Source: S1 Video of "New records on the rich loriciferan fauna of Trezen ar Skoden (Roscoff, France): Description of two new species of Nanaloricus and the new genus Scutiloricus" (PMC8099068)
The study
The authors describe the anatomy of loriciferans, microscopic marine animals living between sediment grains, from coarse shell gravel dredged at 42–55 m depth. They use light microscopy of fixed and live animals, scanning electron microscopy and line drawings. An adult body has a head (mouth cone and an introvert bearing rows of spine-like scalids), a neck, a short thorax, and an abdomen encased in a lorica, a cuticle of plates with anterior spikes.

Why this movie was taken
It adds a live view to descriptions based mostly on fixed specimens. It shows one adult female Nanaloricus mathildeae, wild-collected, dorsal view, in transmitted light; no stain or fluorescent marker. Live animals were photographed in sea water under cover slips with DIC optics; the exact video settings are not given. A title card, "Live loriciferan", comes first; single panel. No clock, frame interval or scale bar is given; many frames are repeats. The fixed male holotype is 283 µm long.

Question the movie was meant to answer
How does the living animal move and change its body shape, and what internal organs can be seen?

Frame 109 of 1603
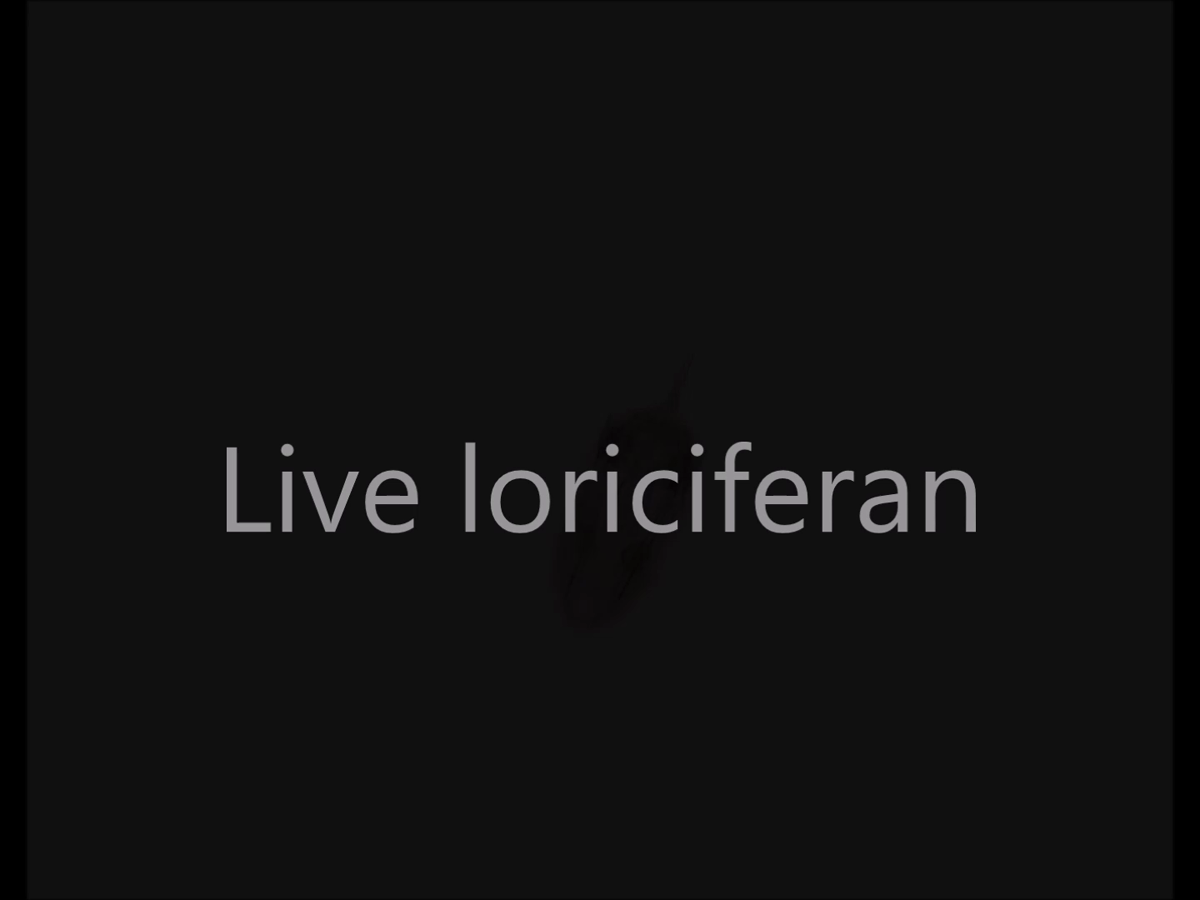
The animal is an adult female *Nanaloricus mathildeae*, a loriciferan that lives in the spaces between shell-gravel grains and is probably about a quarter of a millimetre long, judging from the male holotype. Its soft front end carries a mouth cone and an introvert ringed with scalids, joined by neck and thorax to an abdomen encased in the stiff plates of the lorica. From anatomical work on *Nanaloricus*, longitudinal retractor muscles probably pull the head back into the lorica, while transverse abdominal muscles are thought to raise the internal pressure and help push it out; the front scalids are described as sensory and propulsive, used in forward jumps (PMC3637080). A pharyngeal bulb pumps food from the mouth cone into the midgut, and the female's paired ovaries lie in the abdomen alongside the gut.

Fixation freezes one posture, so the live view tests how far the body shape really changes and which organs show through the unstained cuticle. Here the animal is only a faint silhouette emerging behind the title: a broad, elongated body with a thin process at one end, most likely the extended mouth cone. If so, the head is at least partly everted. Neither movement nor internal organs can be judged yet.

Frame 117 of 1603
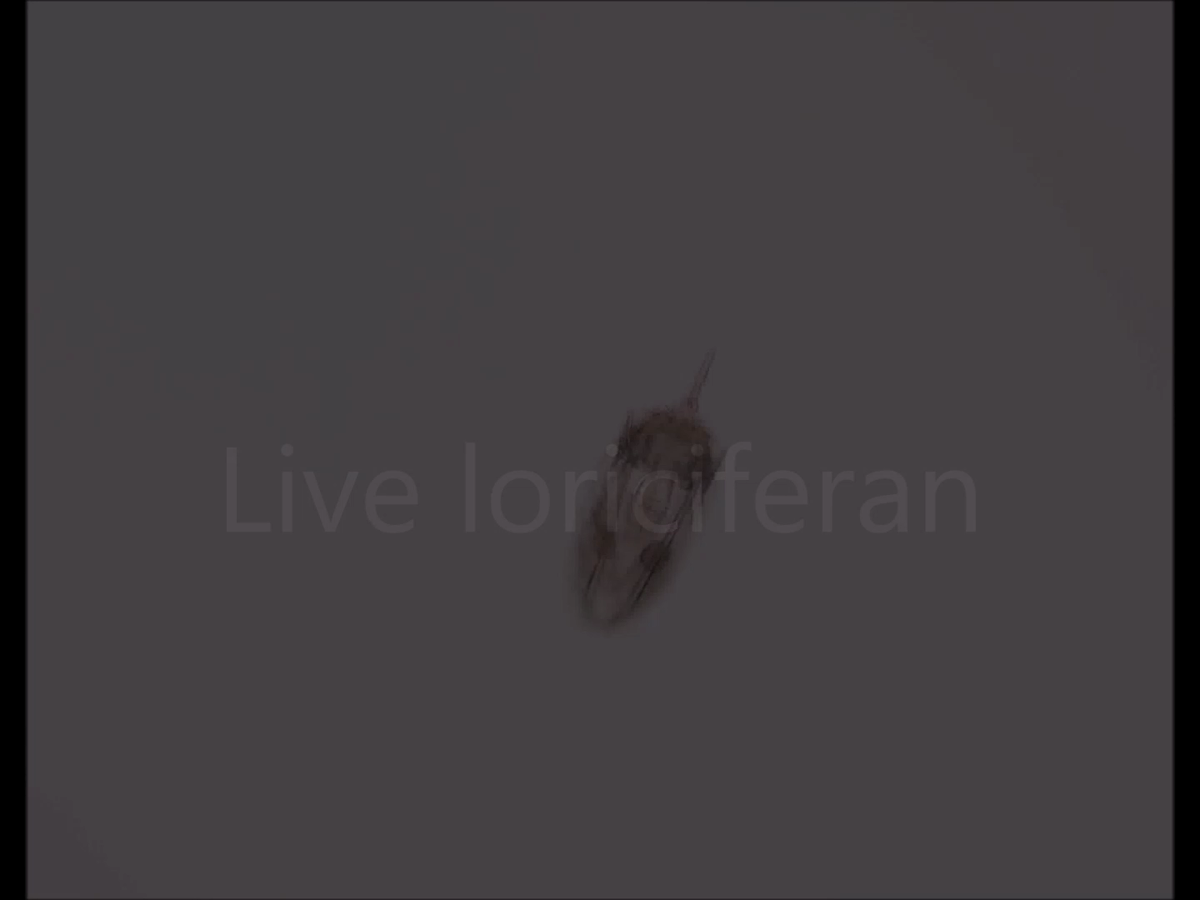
The female holds her front end out with the mouth cone extended, so the head is at least partly everted, as suspected. The slender cone projects ahead of a dense, bristly collar, probably the introvert with its crowded scalids, some of them pointing backward along the sides. Behind it, long dark lines run down the abdomen, probably edges or ridges of the lorica plates.

Her unstained cuticle lets some internal structure through: a pale rounded area near the front of the abdomen and a dark patch on either side farther back. The dark pair could be ovaries, glands or dense gut tissue, and the pale area could be midgut or an oocyte; this view cannot decide.

Cone, collar and abdomen shift together by a small fraction of body length and keep their proportions, so no eversion or retraction shows. With no fixed landmark, her own movement cannot be separated from drift or stage motion.

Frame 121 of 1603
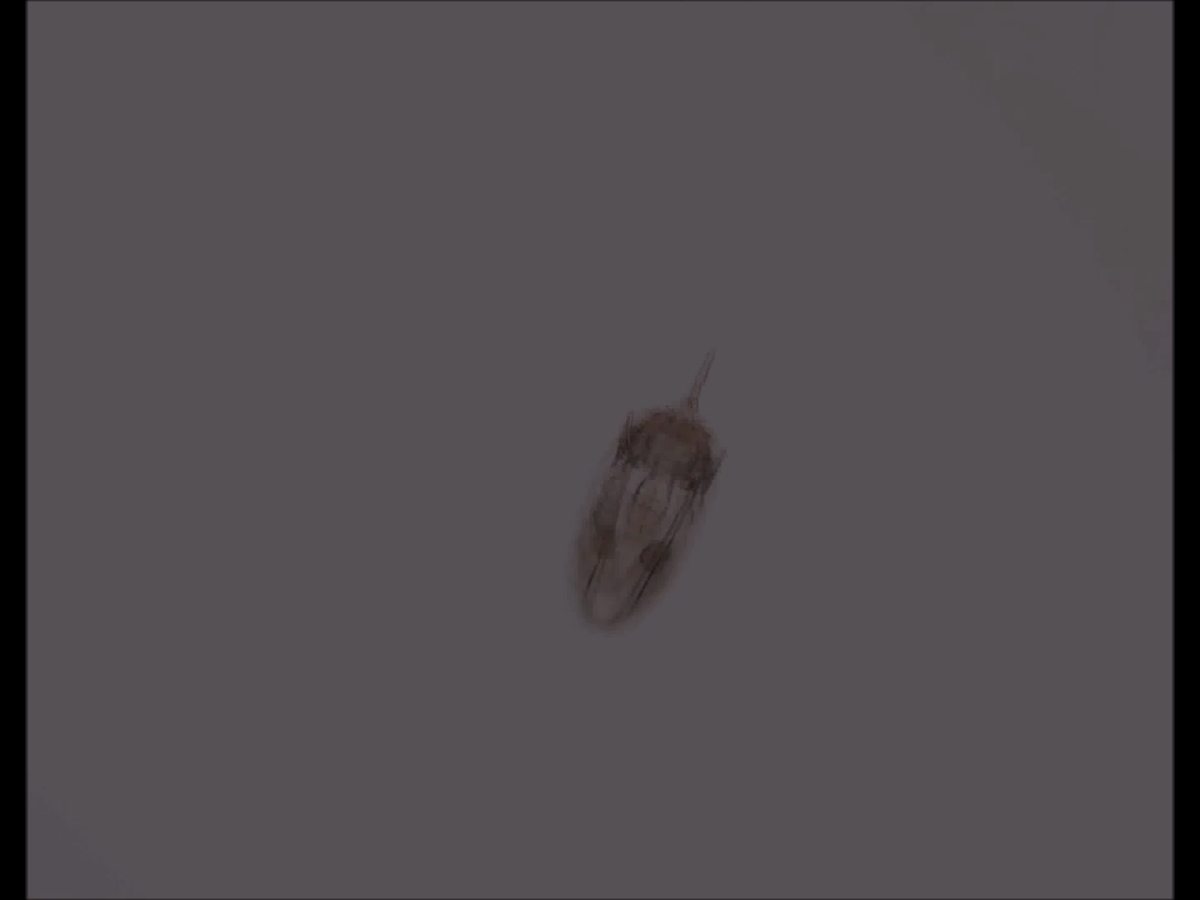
The female holds her posture over this short interval: the mouth cone stays extended, and the cone tip, collar and rear of the abdomen keep their places, so no net eversion, retraction or locomotion shows. Brief stillness does not tell us whether her muscles are resting or holding fluid pressure against retraction.

With the title gone, pointed projections stand out on both sides of the collar, angled forward. They could be anterior spikes of the lorica or scalids. If they are spikes, they mark the front rim of the lorica, and the bristly dome bulges slightly beyond their tips with the cone ahead of it, which supports an everted introvert.

The pale midline structure behind the collar now shows a darker outline, making a pharyngeal bulb another candidate besides midgut or oocyte. The lateral dark patches look unequal, one compact and rounded, the other diffuse, perhaps because they lie at different depths. Clearer contrast, rather than organ movement, probably explains these differences.

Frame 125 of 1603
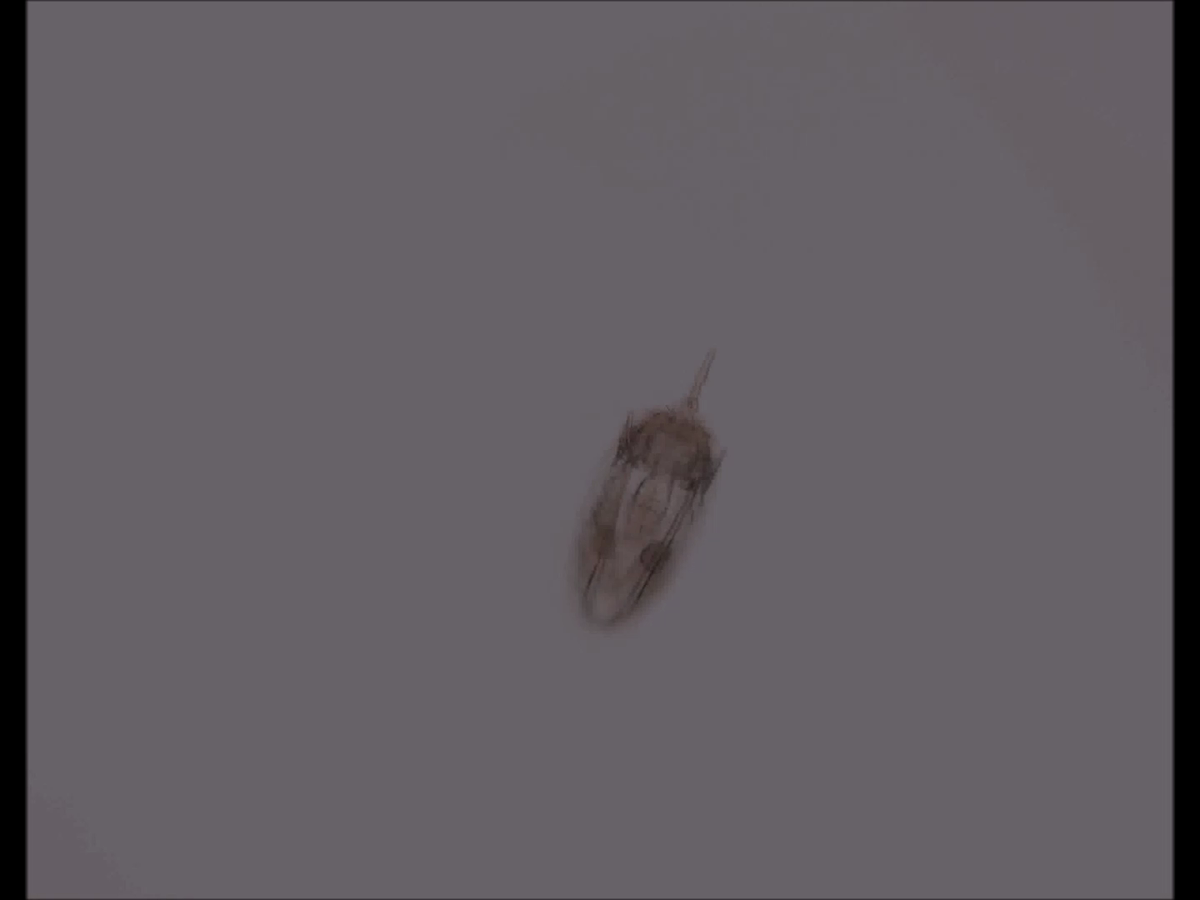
The female does not visibly change posture: the mouth cone, the bristly collar, the paired forward-pointing projections and the rear of the abdomen all keep their places and proportions. Her head neither everts further nor withdraws, so nothing here shows retractor muscles or internal fluid pressure at work. Because many frames in this movie are repeats, this stillness may partly be the same image shown again, and it is weak evidence that she is resting.

Her internal organs also stay put. The pale midline structure behind the collar and the compact dark body to one side of it keep their positions relative to the long lines of the abdomen, with no sign of pharyngeal pumping or gut movement. The scene is still brightening, so small differences in organ contrast should not be read as physiology. The identity of these organs remains open.

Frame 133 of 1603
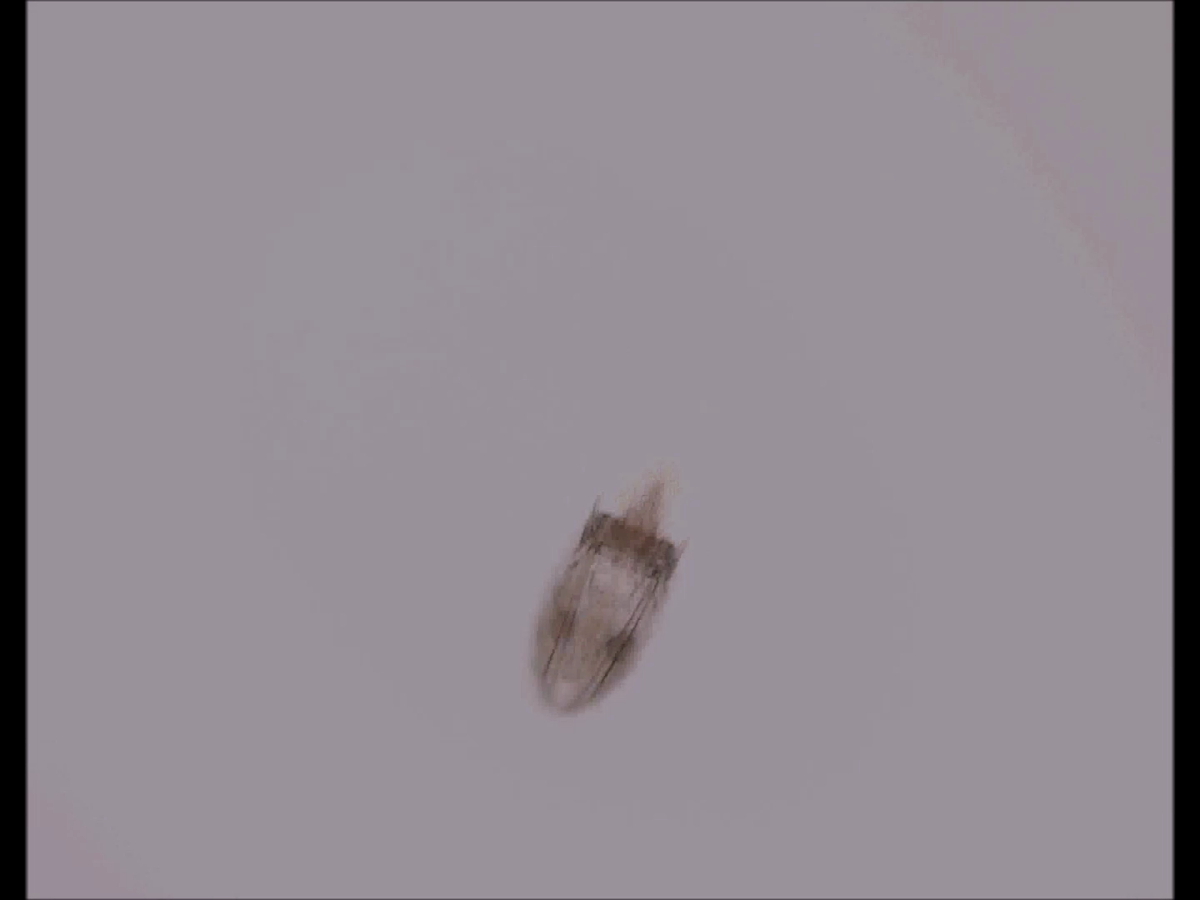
The female pulls her soft front end in while the lorica keeps its size, which suggests that retractor muscles are drawing the introvert back. The bristly dome between the forward-pointing projections flattens, and the slender mouth cone gives way to a shorter, broad-based tuft. She shortens by roughly 10% overall, while the plated abdomen hardly changes. The tuft is probably scalids swinging forward and bundling around the cone as the introvert folds inward, though blur hides single scalids. The projections stay with the abdomen as the dome changes, so they are more likely lorica spikes.

Inside, the outlined midline structure loses its shape and a broad pale area lies behind the front rim. A pharyngeal bulb drawn backward could explain this, as could a focus change; the dark lateral bodies persist.

She also shifts rearward by nearly half a lorica length. In other nanaloricids head retraction comes with a short backward movement (PMC3637080), so active recoil is the likelier reading, though from this one abrupt step stage motion or a gap in recording cannot be excluded.

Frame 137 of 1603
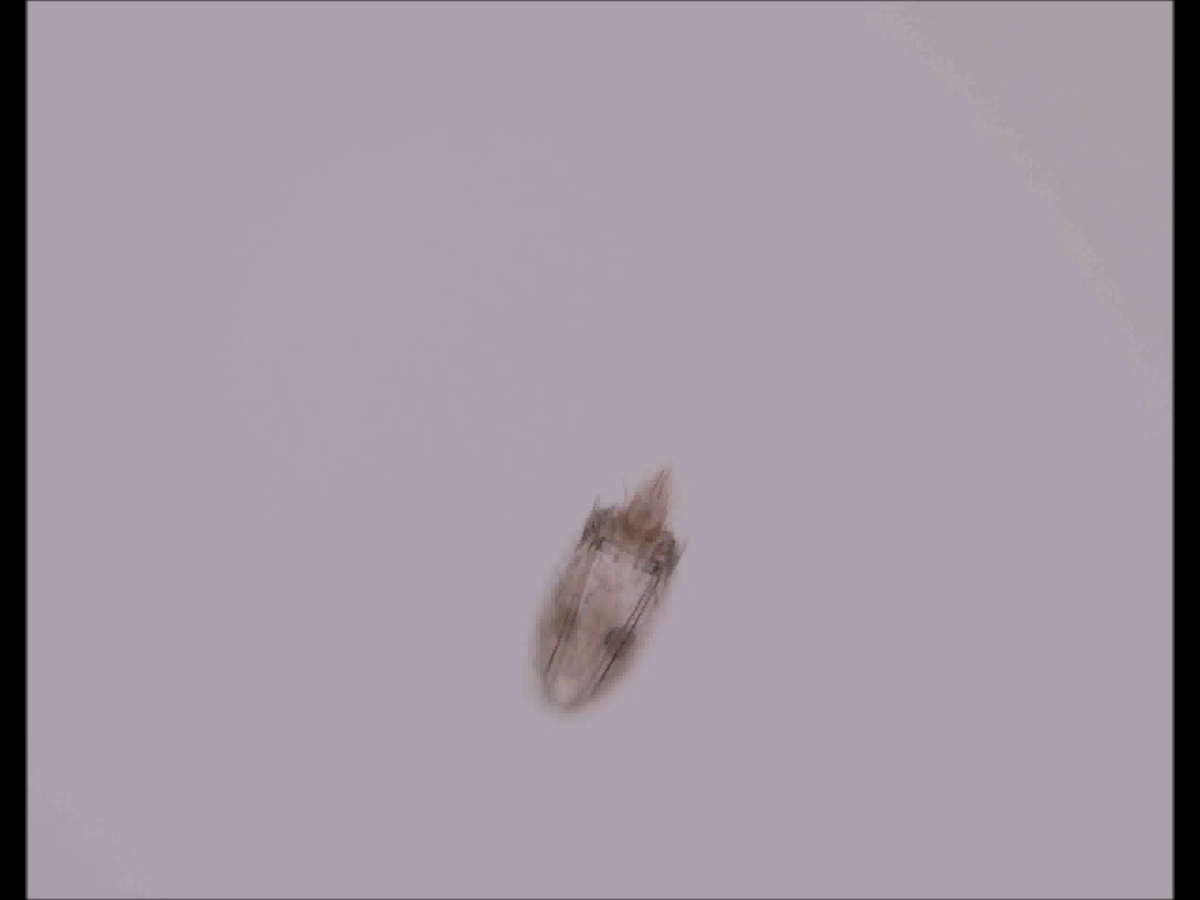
The female keeps her head mostly withdrawn and rearranges only the soft front end, while the lorica, its anterior spikes and the rear of the abdomen hold their places. Stage motion would have carried the plates along too, so this small change probably comes from the head itself. The tuft is now a sharper cone of several strands converging on one tip, which supports scalids folded forward around the mouth cone. Its tip has shifted slightly toward one side, and a few fine bristles stand free on the other. The dark band across the lorica's front opening looks more broken, perhaps as the folded introvert settles or begins to push out; clearer detail could account for part of this.

Retractor muscles probably still hold the introvert back, since the body has not lengthened appreciably. The compact dark lateral body stays put as the head shifts, so it belongs to the abdomen rather than to the retractable front end, though whether it is ovary, gland or gut remains open.

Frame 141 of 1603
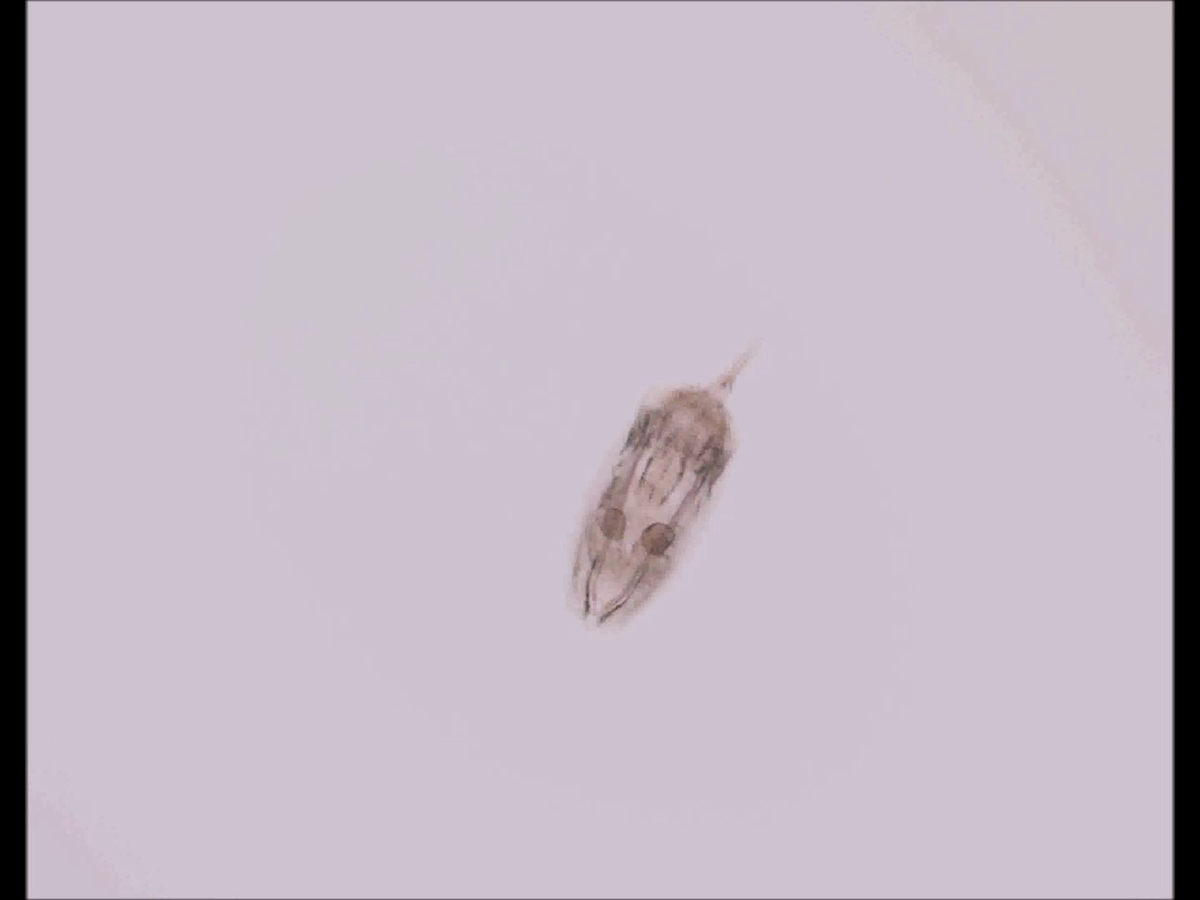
The female everts her head again, reversing the retraction. The introvert bulges out first as a rounded dome between the lorica spikes, then the mouth cone extends from it as a slender process, slightly off the dome's axis. She lengthens by roughly a quarter. Most of this is the soft front end, but the rear of the lorica also looks longer and sharper by about a tenth of the lorica's length; a stiff lorica coming level after lying tilted explains that best. Relaxing retractors and rising body-fluid pressure probably drive the eversion, though neither can be seen.

Inside, the outlined midline structure reappears behind the front rim as the head emerges. That fits a pharyngeal bulb carried with the mouth cone, but focus has changed too. Two dark, rounded bodies now lie sharply on either side of the midline; the previously diffuse one was probably out of focus. Their pairing favours ovaries with oocytes, or glands, over an unpaired gut.

She also lies farther forward by nearly half a lorica length. Retraction came with a rearward shift and eversion with a forward one, the pattern of backward movement and forward jump described in other nanaloricids (PMC3637080), so this is probably locomotion, though stage motion remains possible.

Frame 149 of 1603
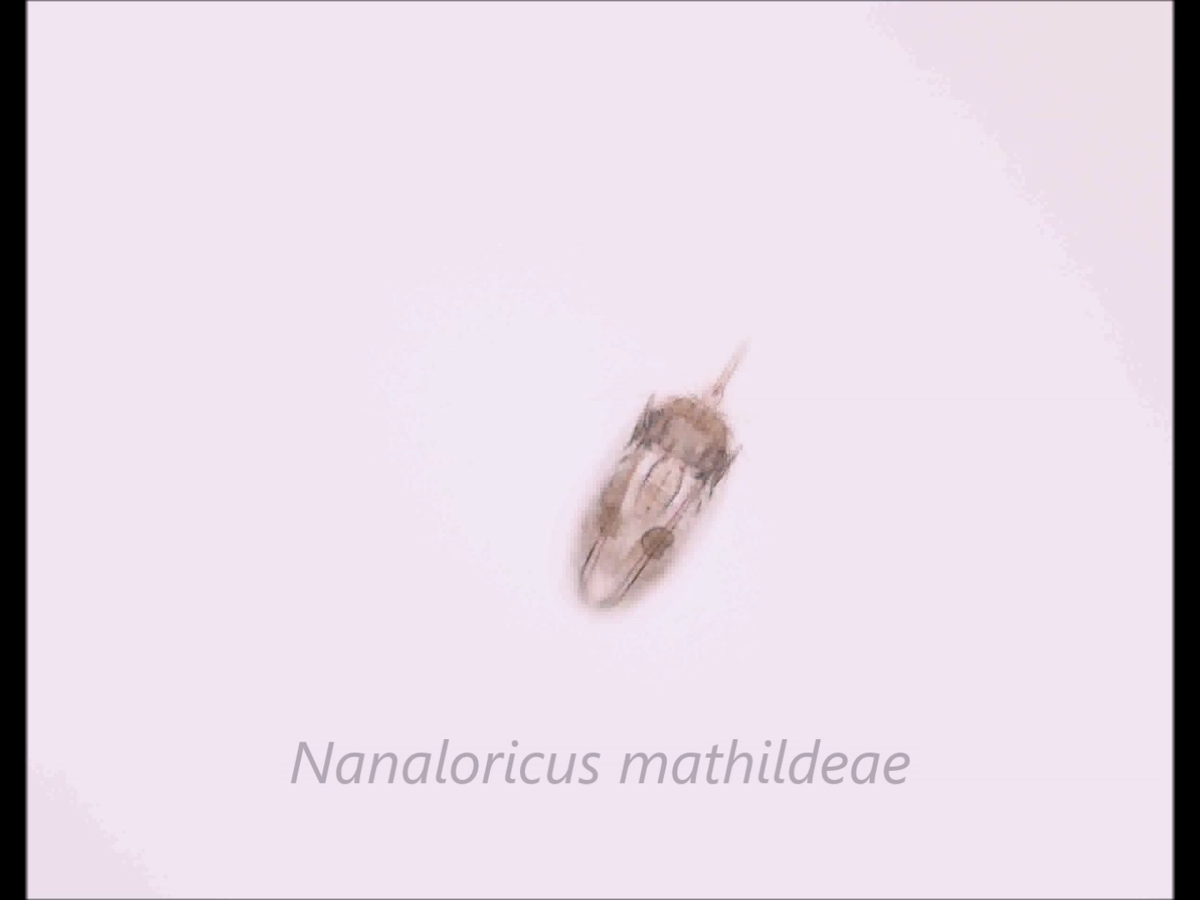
The female keeps her head everted through this interval: the introvert dome still bulges between the lorica spikes and the mouth cone still projects from it, slightly off axis. Holding it there probably takes sustained fluid pressure or relaxed retractors, and neither is visible. She looks only slightly shorter, mostly because the rear of the lorica appears rounder and blunter, while one dark lateral body and the cone tip barely move. That fits a small tilt or roll, or a focus change, better than retraction.

The lorica spikes now flare clearly on both flanks of the dome, and the midline structure behind it shows as an elongated oval with dark sides. A pharyngeal bulb remains plausible, but its outline sharpened without any head movement, so my earlier link between its reappearance and eversion is weaker. One lateral body has blurred while its partner stays crisp, so the pair probably lie at different depths. They could still be ovaries, oocytes or glands.

